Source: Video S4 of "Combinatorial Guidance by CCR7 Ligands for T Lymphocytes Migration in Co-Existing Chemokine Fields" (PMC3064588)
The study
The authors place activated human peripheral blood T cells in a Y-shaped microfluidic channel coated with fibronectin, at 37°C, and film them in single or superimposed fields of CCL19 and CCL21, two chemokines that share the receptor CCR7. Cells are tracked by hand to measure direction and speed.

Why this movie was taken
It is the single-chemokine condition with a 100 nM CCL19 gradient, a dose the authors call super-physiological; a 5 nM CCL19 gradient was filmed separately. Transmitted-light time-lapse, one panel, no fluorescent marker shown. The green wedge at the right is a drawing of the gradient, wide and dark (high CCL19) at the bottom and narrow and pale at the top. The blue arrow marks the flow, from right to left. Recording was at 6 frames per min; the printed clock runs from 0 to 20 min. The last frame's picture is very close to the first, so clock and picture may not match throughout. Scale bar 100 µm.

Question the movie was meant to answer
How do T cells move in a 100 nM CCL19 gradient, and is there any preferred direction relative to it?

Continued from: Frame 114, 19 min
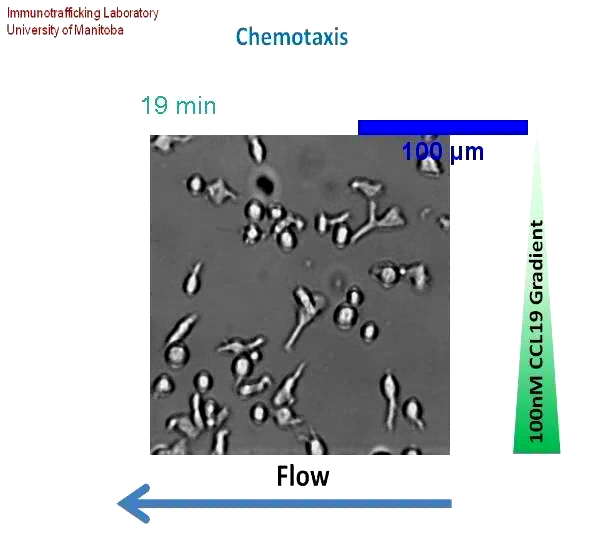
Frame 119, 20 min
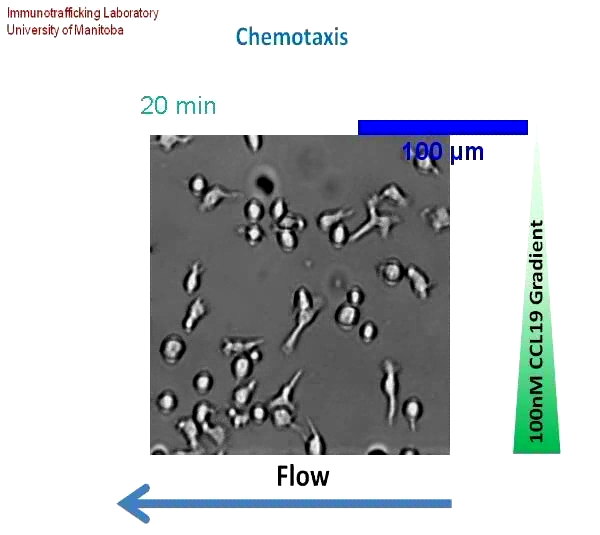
The T cells end with only a slight lean toward high CCL19, carried by the downstream, high-CCL19 side, and their steering is still easily diverted. At the downstream edge, a compact cell climbs about 10 µm while staying round, so rounding need not mean stopping. The S-shaped cell stays across the gradient at first, then swings round and shifts roughly 8 µm up it and downstream, so its turn along the flow was brief. CCR7 may have helped restore that heading.

Others go elsewhere. One cell leaves its rounded partner against the flow and down the gradient, about 12 µm. Another escapes the downstream cluster about 10 µm straight against the flow, compacting as it goes, so it must be pulling itself on fibronectin.

Near low CCL19, the fanned cell travels about 16 µm against the flow, while the many-pronged cell gathers into one body with a trailing upstream tail, probably as myosin II retracts losing protrusions. The tailed cells near the source still barely travel. Over the recording as a whole, up- and down-gradient moves nearly balance, so CCR7 guidance looks intermittent, strongest at 9–11 and 14 min, rather than a steady pull.

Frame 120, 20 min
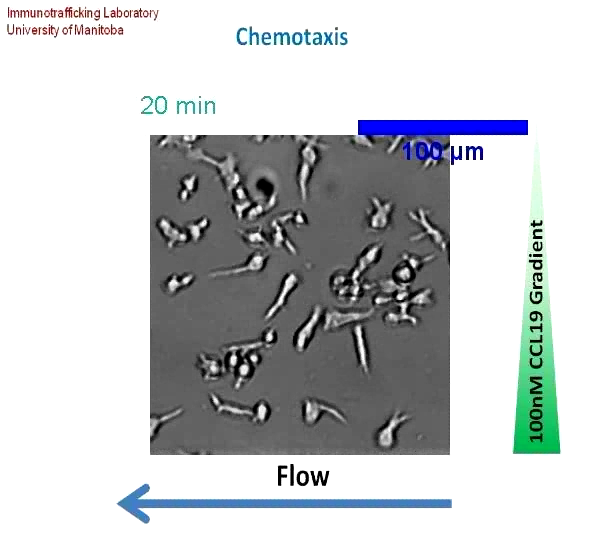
The T cells did nothing here that can be read as behaviour. The movie returns to an arrangement very close to its opening one while the clock stays at 20 min, and migration cannot replace every cell's position and shape at once. The previous frame is therefore the last usable state.

Setting the two side by side does help. The opening population is mostly drawn-out, branched or clustered, with crowding toward low CCL19 and only a few cells near the source. By the end, the high-CCL19 half holds somewhat more than half of the bodies instead of about 40%, especially downstream, and more are compact or rounded. That shift fits partial CCR7 steering at 100 nM with flow adding downstream drift, though cells also entered and left the field. The compaction may reflect weaker spreading or stronger cortical contraction, perhaps under prolonged CCL19, but that is a guess.

My reading stays an intermittent bias up the gradient, easily diverted by contact, flow and polarity changes.

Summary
Activated T cells grip fibronectin through integrins, probably pushing with actin at the front and contracting the rear with myosin II. CCR7 can bias where the front forms. At 0 min most cells are drawn out, branched or clustered. Until about 5 min they show no lasting attraction, and at 3–5 min more of them shift toward low CCL19 than toward high. From 9 to 11 min climbing cells clearly outnumber retreating ones, mostly in the low-CCL19 half, and some turn or split their fronts before aligning with the gradient. This lean lapses at 12–13 min, returns at 14 min, fades at 15–16 min and later persists mainly in the downstream, high-CCL19 cells. Some cells near the source move down the gradient.

Until about 16 min, roughly two moves in three go with the flow; later the two directions balance. Flow runs across the gradient, so as drawn it cannot supply the climb, but it does probably carry off weakly attached cells, including two at 6 min. The last cell picture nearly repeats the opening arrangement, which migration cannot explain, so I leave it out.

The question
Partly. T cells in 100 nM CCL19 crawl actively, often 8–18 µm between the frames examined, by extension, rear retraction, turning and pausing. The direction is mixed. After the cells, the movie shows the authors' track map: only two tracks are drawn as going away from the source, and about five-sixths of the drawn path length belongs to cells heading toward it. In their 5 nM CCL19 movie about 60% does, and in their 100 nM CCL21 movie all of it. Those maps support attraction at 100 nM, but they cover chosen cells. Counting every cell body that could be followed, with some tracks broken by contacts, about half (49–53%) of moves over the 20 min go up the gradient, against 47% at 5 nM CCL19 and about 61% in 100 nM CCL21. From 8 to 12 min it is about two in three. I therefore read intermittent attraction, easily masked by flow and contacts, and my early idea that near-saturated CCR7 would abolish sensing is weakened. In another assay, human T cells in a CCL19 gradient also followed a biased random walk dominated by chemokinesis [PMC8033042]. Hand-tracking all cells, beside a no-gradient control filmed under the same flow, would decide it.

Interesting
1. The long central cell swaps its broad and thin ends repeatedly with little travel: broad toward high CCL19 at 2–4 min, toward low at 6 min, toward high at 9–11 min and toward low again by 16 min. Its polarity may switch faster than its adhesions release. Fairly sure of the shape change, less of the cause, since neighbours overlap it. Label actin and myosin II, and test whether integrin or ROCK inhibition changes switching.

2. Downstream drift is as consistent as the climb until about 16 min, and the 5 nM CCL19 movie shows a similar drift. In other work, CD4 T cells crawl with the flow on VCAM-1 but against it on ICAM-1 [PMC6527389], so the fibronectin-binding integrins may set this bias. Moderately sure of the drift, low confidence in the cause. Vary or stop the flow, and compare fibronectin with ICAM-1.

3. Contact seems to redirect T cells: one slides around a rounded partner at 17 min and leaves it by 20 min, while some clusters persist. Adhesion or crowding may override CCR7 steering. Moderately sure. Compare sparse and dense cultures, and block LFA-1–ICAM-1.

